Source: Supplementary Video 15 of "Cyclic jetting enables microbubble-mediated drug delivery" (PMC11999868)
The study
The authors grow monolayers of human umbilical vein endothelial cells (HUVECs) on a thin plastic (polycarbonate) membrane, let single phospholipid-coated, perfluorobutane-filled microbubbles float up against the cells in saline containing propidium iodide, and drive them with short ultrasound pulses directed from below (75° to the horizontal in the cell chamber). They film from the side and separately check by fluorescence whether propidium iodide, used as a model drug, has entered the cell.

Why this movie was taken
It is one of two examples of bubble behaviour on cells, to be compared with bubbles on a soft hydrogel. One bubble, resting radius 2.9 µm, touches a cell and receives one pulse (1 MHz, so one cycle per µs; 150 kPa; 20 cycles). Single panel, greyscale bright-field side view, no fluorescent marker. Recorded at 10 million frames per second: 200 frames, 0.1 µs apart, clock 0.1 to 20.0 µs. Field 40 × 40 µm (0.16 µm per pixel). The cell and plastic are not labelled in the frames.

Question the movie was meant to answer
How do the size, shape and position of a bubble in contact with a cell change during an ultrasound pulse?

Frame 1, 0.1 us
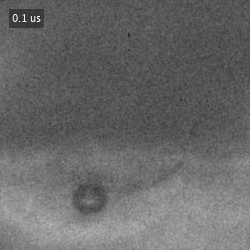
A lipid-coated gas microbubble rests against the outer surface of a living endothelial cell, the side that would face blood in a vessel. The HUVEC lines the underside of the plastic, so buoyancy holds the bubble against it. The dark upper region is probably the plastic. The paler zone beneath it, bounded by a faint oblique line rising from the bubble toward the plastic, is probably the cell body, about 5 µm deep near the bubble and thinning to one side.

The plasma membrane normally excludes propidium iodide, which fluoresces strongly once it enters and binds nucleic acids. Perfluorobutane is far more compressible than water or cytoplasm, so ultrasound should make the bubble shrink and swell each microsecond, concentrating mechanical stress on the nearby membrane and cortex. The lipid coat stabilises the bubble and affects how it oscillates. In other work, bubbles beside surfaces can also lose their spherical shape, move or form jets; whether this one does is what the movie tests.

At 0.1 µs the bubble appears at rest: its dark, gas-refracted rim is nearly round and about 5–6 µm across, matching the stated 2.9 µm radius. The cell shows no clear indentation, though its contact is blurred. Without fluorescence, this view cannot report membrane permeability.

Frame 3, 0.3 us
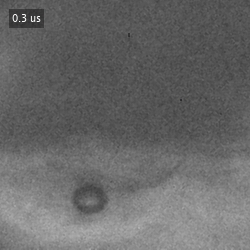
The bubble and endothelial cell have not measurably responded yet. Over these 0.2 µs the bubble stays nearly round and about 5–6 µm across, seated at the same place on the cell. The cell's faint free edge still slopes from near the bubble toward the plastic, and its small differences in sharpness and outline are no larger than frame-to-frame noise.

This interval is only a fifth of an acoustic cycle, but a strongly driven bubble could already change radius visibly in that time. The pulse has therefore probably not reached the bubble, or its pressure is still too low to move the gas and lipid coat by more than a pixel or so (0.16 µm). Sound covers about 0.3 mm of saline in 0.2 µs, so a short arrival delay is plausible. These frames give a resting baseline for judging later changes in the bubble and any deformation of the cell surface.

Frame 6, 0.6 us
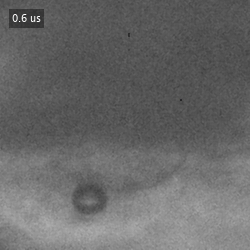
The bubble and the endothelial cell are still essentially at rest. The gas core stays nearly round and about 5.6 µm across, touching the same patch of cell, and the cell's free edge keeps its slope from the contact toward the plastic. Slight differences in the bubble's rim and bright centre are no larger than the flicker between neighbouring frames.

The record now spans 0.5 µs, half an acoustic cycle. That is long enough for a steadily driven bubble to go from one size extreme to the other, so this stillness supports the view that the pulse has not arrived or is only beginning to build. A bubble of this size probably resonates not far from 1 MHz, so its swings could take a few cycles to grow even after the pressure arrives. For now, the cell's membrane and cortex show no visible deformation by the bubble.

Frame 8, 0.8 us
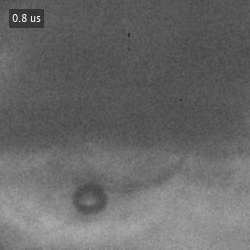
The microbubble and the endothelial cell are still at rest. Through 0.8 µs the bubble stays nearly round and about 5.5 µm across on the same patch of cell, and the cell's free edge keeps its slope toward the plastic. The small changes in the edge's sharpness are within the frame-to-frame flicker.

The record now covers 0.7 µs without a visible swing in bubble size, so any pressure reaching the bubble is still too weak to produce a resolvable response.

The resting contact should also be very gentle. Buoyancy on a gas bubble this size is only about 1 piconewton, probably too little to flatten the bubble or dent the cell's actin-supported cortex noticeably. That fits the round outline and the lack of a clear indentation, so a later dent or flattening would point to forces from the ultrasound rather than the bubble's own lift.

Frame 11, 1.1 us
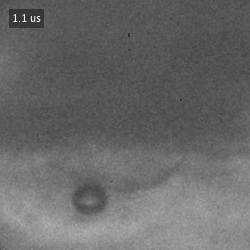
The microbubble and the endothelial cell remain at rest. From 0.8 to 1.1 µs the bubble stays nearly round, about 5.5 µm across and on the same patch of cell, while the cell's free edge only varies in sharpness, as it has from frame to frame throughout.

The record now spans 1.0 µs, a full acoustic cycle. A steadily driven bubble would have passed through both a compressed and an expanded phase in that time, so the stillness cannot be explained by sampling it at an unlucky phase. The pulse has most likely not arrived, or only its weak leading edge has.

The cell bulges to about 6–7 µm from the plastic just beside the bubble, then tapers away. In spread endothelial cells the thickest part usually lies over the nucleus, so the bubble may be sitting near it, though no nucleus can be made out here.

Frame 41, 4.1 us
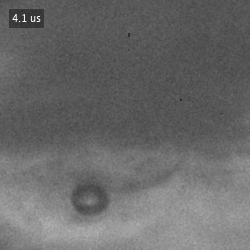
The ultrasound pulse has now reached the microbubble, which shrinks and swells against the endothelial cell. It stays at rest through about 2.1 µs, then responds with compression: it is visibly smaller by 2.3 µs and about 5 µm across at 2.5 µs, before a first expansion to about 6.8 µm at 2.9 µs. In the next cycle it shrinks to about 4.9 µm by 3.3 µs, rebounds slightly near 3.5 µs, dips again to about 4.7 µm at 3.6 µs, and expands to about 6.9 µm by 3.9 µs. The two dips within about one acoustic cycle suggest a non-sinusoidal response, probably the bubble's own faster ringing superimposed on the 1 MHz drive.

The fast expansion moves the gas surface at roughly 4 m/s. The lipid coat must cover about twice as much area at the peak as at the smallest size, so it probably alternates between crowded and stretched.

The bubble stays seated and broadly rounded, with no jet resolved. The cell's visible free edge is unchanged, so its membrane and cortex are probably being pushed and pulled locally without a resolvable lasting dent. Actin remodelling is far too slow to respond on this timescale.

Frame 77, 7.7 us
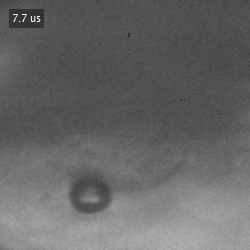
The microbubble now oscillates harder, and the ultrasound has probably begun to press it into the endothelial cell. Over the latest cycle it swells to about 7.7 µm wide at 6.9 µs, contracts to about 4 µm by 7.3 µs, and is back to about 6.7 µm at 7.7 µs. It shrinks from 6.6 to 4 µm in 0.2 µs but takes twice as long to regrow, probably because inertia of the inrushing saline speeds collapse. The earlier double dip is not evident, so it was probably a start-up transient. The lipid coat's area now varies more than threefold, so it probably buckles and then parts.

Compared at the same size and the same phase, the bubble's far edge lies about 0.3 µm closer to the plastic while shrinking and about 0.5 µm closer while regrowing than near 4 µs. Within the latest cycle the far edge also sits about 0.5 µm nearer the plastic during regrowth than during shrinkage, so each collapse now draws the gas toward the cell. Radiation force, perhaps with attraction toward the plastic, could produce the slower advance; the membrane probably indents locally, though the contact is blurred and the cell's visible edge holds its slope. When large, the bubble is wider than tall, consistent with confinement by the cell. No jet is resolved.

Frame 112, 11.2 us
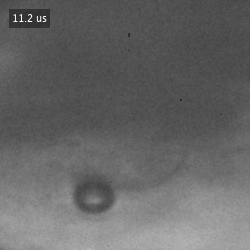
The microbubble now collapses violently enough to lose its round shape against the endothelial cell. The collapse at 9.3 µs already leaves a small body with a bulge on one side. From 10.2 to 10.3 µs it shrinks from about 6.2 to 3.2 µm across, becoming a small, lobed body, then rebounds through a boxy outline at 10.4 µs. It peaks about 9.3 µm wide and 8 µm tall at 10.9 µs and is shrinking again at 11.2 µs. Such collapse means walls averaging roughly 15 m/s, and probably a surface shape instability, so the cell's confinement need not alone explain the flattening noted earlier.

The instability also breaks the repeat from cycle to cycle. Until 9.5 µs the far edge, compared at equal size during regrowth, creeps toward the plastic by about 0.2 µm per cycle; at 10.5 µs it instead sits about 1 µm farther out. Compared during shrinkage it has still advanced about 0.4 µm since 8.1 µs, so indentation is probably still deepening slowly. The bubble has also shifted about 0.5 µm along the cell toward its sloping edge.

A faint pale streak across the gas toward the cell at 10.5 µs could be a liquid jet, which in other work can puncture membranes, but refraction could also produce it. The cell's free edge a few micrometres away may have moved outward by up to 0.2 µm, barely above resolution; membrane damage under the contact remains unseen.

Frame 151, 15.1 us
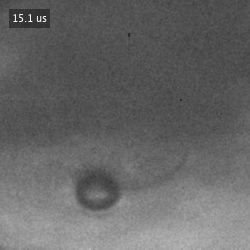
The microbubble has developed a strong shape oscillation that repeats every two acoustic cycles, so successive collapses load the endothelial cell differently. At 11.4 µs the wall facing the saline has caved in toward the cell. One cycle later, at 12.3 µs, the gas shrinks to a compact body about 3.4 µm wide on the side away from the cell, with only a faint remnant between them. At 13.4 µs the far wall is flattened again, and at 14.3 µs the gas is a lobed column pointing at the cell. At equal size during regrowth, the far edge differs between successive cycles by about 2.4, then 2.0, then 0.5 µm. A response at half the drive frequency is typical of a parametrically driven surface instability.

Gas is drawn into a narrow point toward the cell from 12.4 µs, still present at 14.7 µs and rounding out near the next peak. A jet striking the cell side, or adhesion there, could pull out such a point, and the caved-in far wall is how jets begin, but no liquid column is clearly resolved. Peaks stay near 8.9 µm wide until the last, about 8.1 µm.

Under the alternation, the far edge while shrinking lies roughly 0.6 µm closer to the plastic at 15.1 µs than at 11.2 µs, and the bubble has slid about 0.5 µm farther toward the cell's sloping edge. That edge now bulges outward by about 0.2 µm a few micrometres from the bubble, which displaced cytoplasm could explain. Membrane opening remains unseen.

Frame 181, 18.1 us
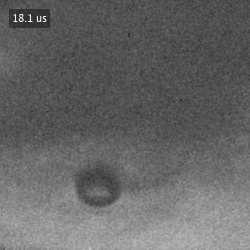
The microbubble is still being driven hard against the endothelial cell, and every second collapse carries its gas toward the cell. From 17.1 to 17.3 µs it shrinks from about 7 to 5 µm wide while its far wall moves nearly 3 µm toward the cell (about 14 m/s), leaving a small protrusion on the side facing away. The collapse at 15.3 µs ends the same way, flat on the saline side. The one between them, at 16.3 µs, instead leaves a tall, narrow gas column whose far edge lies over 2 µm farther from the plastic. Saline rushing in faster from the open side, where neither cell nor plastic blocks it, would favour collapse toward the cell; the two-cycle shape mode probably decides when it happens. The same asymmetry can form jets, but none is resolved.

Regrowth again passes through a pointed shape at 17.7 µs, so the shape oscillation persists. The peak, about 8.8 µm wide at 17.9 µs, gives no sign of progressive gas loss.

At similar size while shrinking, the far edge at 17.1 µs matches that two cycles earlier at 15.1 µs, while at 18.1 µs it lies roughly 0.5 µm closer, as the alternation predicts; against 16.1 µs, its true counterpart, the advance is only about 0.2 µm. The sideways slide has nearly stopped. The cell's visible edge, fainter in noisier frames, keeps its slight outward bulge of about 0.25 µm a few micrometres from the bubble.

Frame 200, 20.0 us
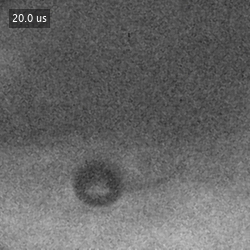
The microbubble still alternates between two kinds of collapse as the recording ends, probably before the 20-cycle pulse is over, and one of them drives gas toward the endothelial cell. The collapse at 18.2 to 18.4 µs leaves a tall body reaching away from the cell. The next, from 19.1 to 19.3 µs, shrinks the bubble from about 6.6 to 5 µm wide while its far wall moves roughly 2.5 µm toward the cell (about 13 m/s), leaving a flat-bottomed dome. Slower saline inflow from the cell side could produce this. A jet is possible, but none is resolved.

Gas regrows to about 8.2 µm at 19.9 µs. At nearly equal width, its far edge lies about 0.8 µm closer to the plastic at 20.0 than at 19.0 µs, the offset expected from the two-cycle shape mode. Compared two cycles apart, at matching size, the far edge is still 0.3 to 0.5 µm closer (19.0 against 17.0 µs, 20.0 against 18.0 µs), so the bubble is probably still pressing slowly deeper.

The cell's free edge now bulges outward by about 0.3 to 0.4 µm a few micrometres from the bubble, slightly more when the bubble is large, and sits 0.1 to 0.2 µm closer to the plastic right beside it. That pattern fits a cell pressed in under the bubble with cytoplasm pushed aside, though the line is faint. Whether it relaxes, and whether the membrane became permeable, remain unseen.

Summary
A lipid-coated gas microbubble turns ultrasound pressure into rapid mechanical loading of one endothelial cell. Both rest unchanged until about 2.1 µs. The bubble then shrinks, visibly by 2.3 µs, and makes its first expansion at 2.9 µs. The swings recur every microsecond and grow, with collapse coming to outpace expansion. By 6.9–7.3 µs the bubble ranges from about 7.7 to 4 µm wide, and the 10.2–10.3 µs collapse leaves a lobed body about 3 µm across.

From about 10.4 µs the bubble stops repeating every cycle and alternates over two. Collapses at 11.4, 13.4, 15.3, 17.3 and 19.3 µs flatten or cave in its saline side and carry gas toward the cell; those between leave gas displaced or stretched away from it. Beneath this alternation it moves toward the plastic and along the cell, probably indenting it under radiation force and attraction to the boundary. It is still oscillating at 20.0 µs. The membrane and cortex under it must be loaded repeatedly, far faster than actin could remodel, but no rupture, entry of propidium iodide or recovery is visible. The study's companion recording of a 3 µm bubble at 160 kPa is captioned as jetting with membrane poration and drug uptake, so the same is plausible here but not shown.

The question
The movie answers this clearly for size, well for shape and partly for position. From about 5.7 µm at rest, the bubble grows to a peak width of about 9.3 µm at 10.9 µs, with minima near 3–5 µm. It is rounded at 4.1 µs, lobed at 10.3 µs, caved in on the saline side at 11.4 µs, a lobed column at 14.3 µs, pointed toward the cell at 14.7 and 17.7 µs, and a flat-bottomed dome at 19.3 µs. Averaged over the last two cycles, its centre lies about 2.3 µm closer to the plastic and 1.5 µm sideways from rest, which removes most of the oscillation. A jet is not resolved, the contact is blurred, and the recording ends before the bubble settles.

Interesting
First, the half-frequency alternation starts abruptly. Its amplitude in the far wall's motion is under 0.1 µm between 6.3 and 10.2 µs and about 1.1 µm over the next four cycles, just after the swings become largest. A surface instability with a pressure threshold could concentrate stress on the membrane every second cycle. I am confident of the alternation, less of its effect. Varying pressure across the threshold while imaging propidium iodide would test this.

Second, the bubble's cell-facing side advances from rest by roughly 4 µm at 20.0 µs, partly through expansion. The cell may be deeply compressed, perhaps including its nucleus. Confidence is moderate, because side-view overlap could mimic this, and the remaining depth is uncertain because the plastic's apparent border shifts by about a micrometre when the lighting changes near 6 µs. Membrane and nuclear labels with imaging after the pulse would help.

Third, the cell's free edge creeps outward by about 0.3 µm a few micrometres from the bubble, while drawing slightly inward right beside it, possibly from displaced cytoplasm. Part of the early shift coincides with the lighting change, but the creep continues after the lighting is steady, and a cell edge in a 60 kPa recording stays level after that change. Confidence is moderate, as the line is faint. Tracking it in repeated recordings, with and without actin disruption, would test this.

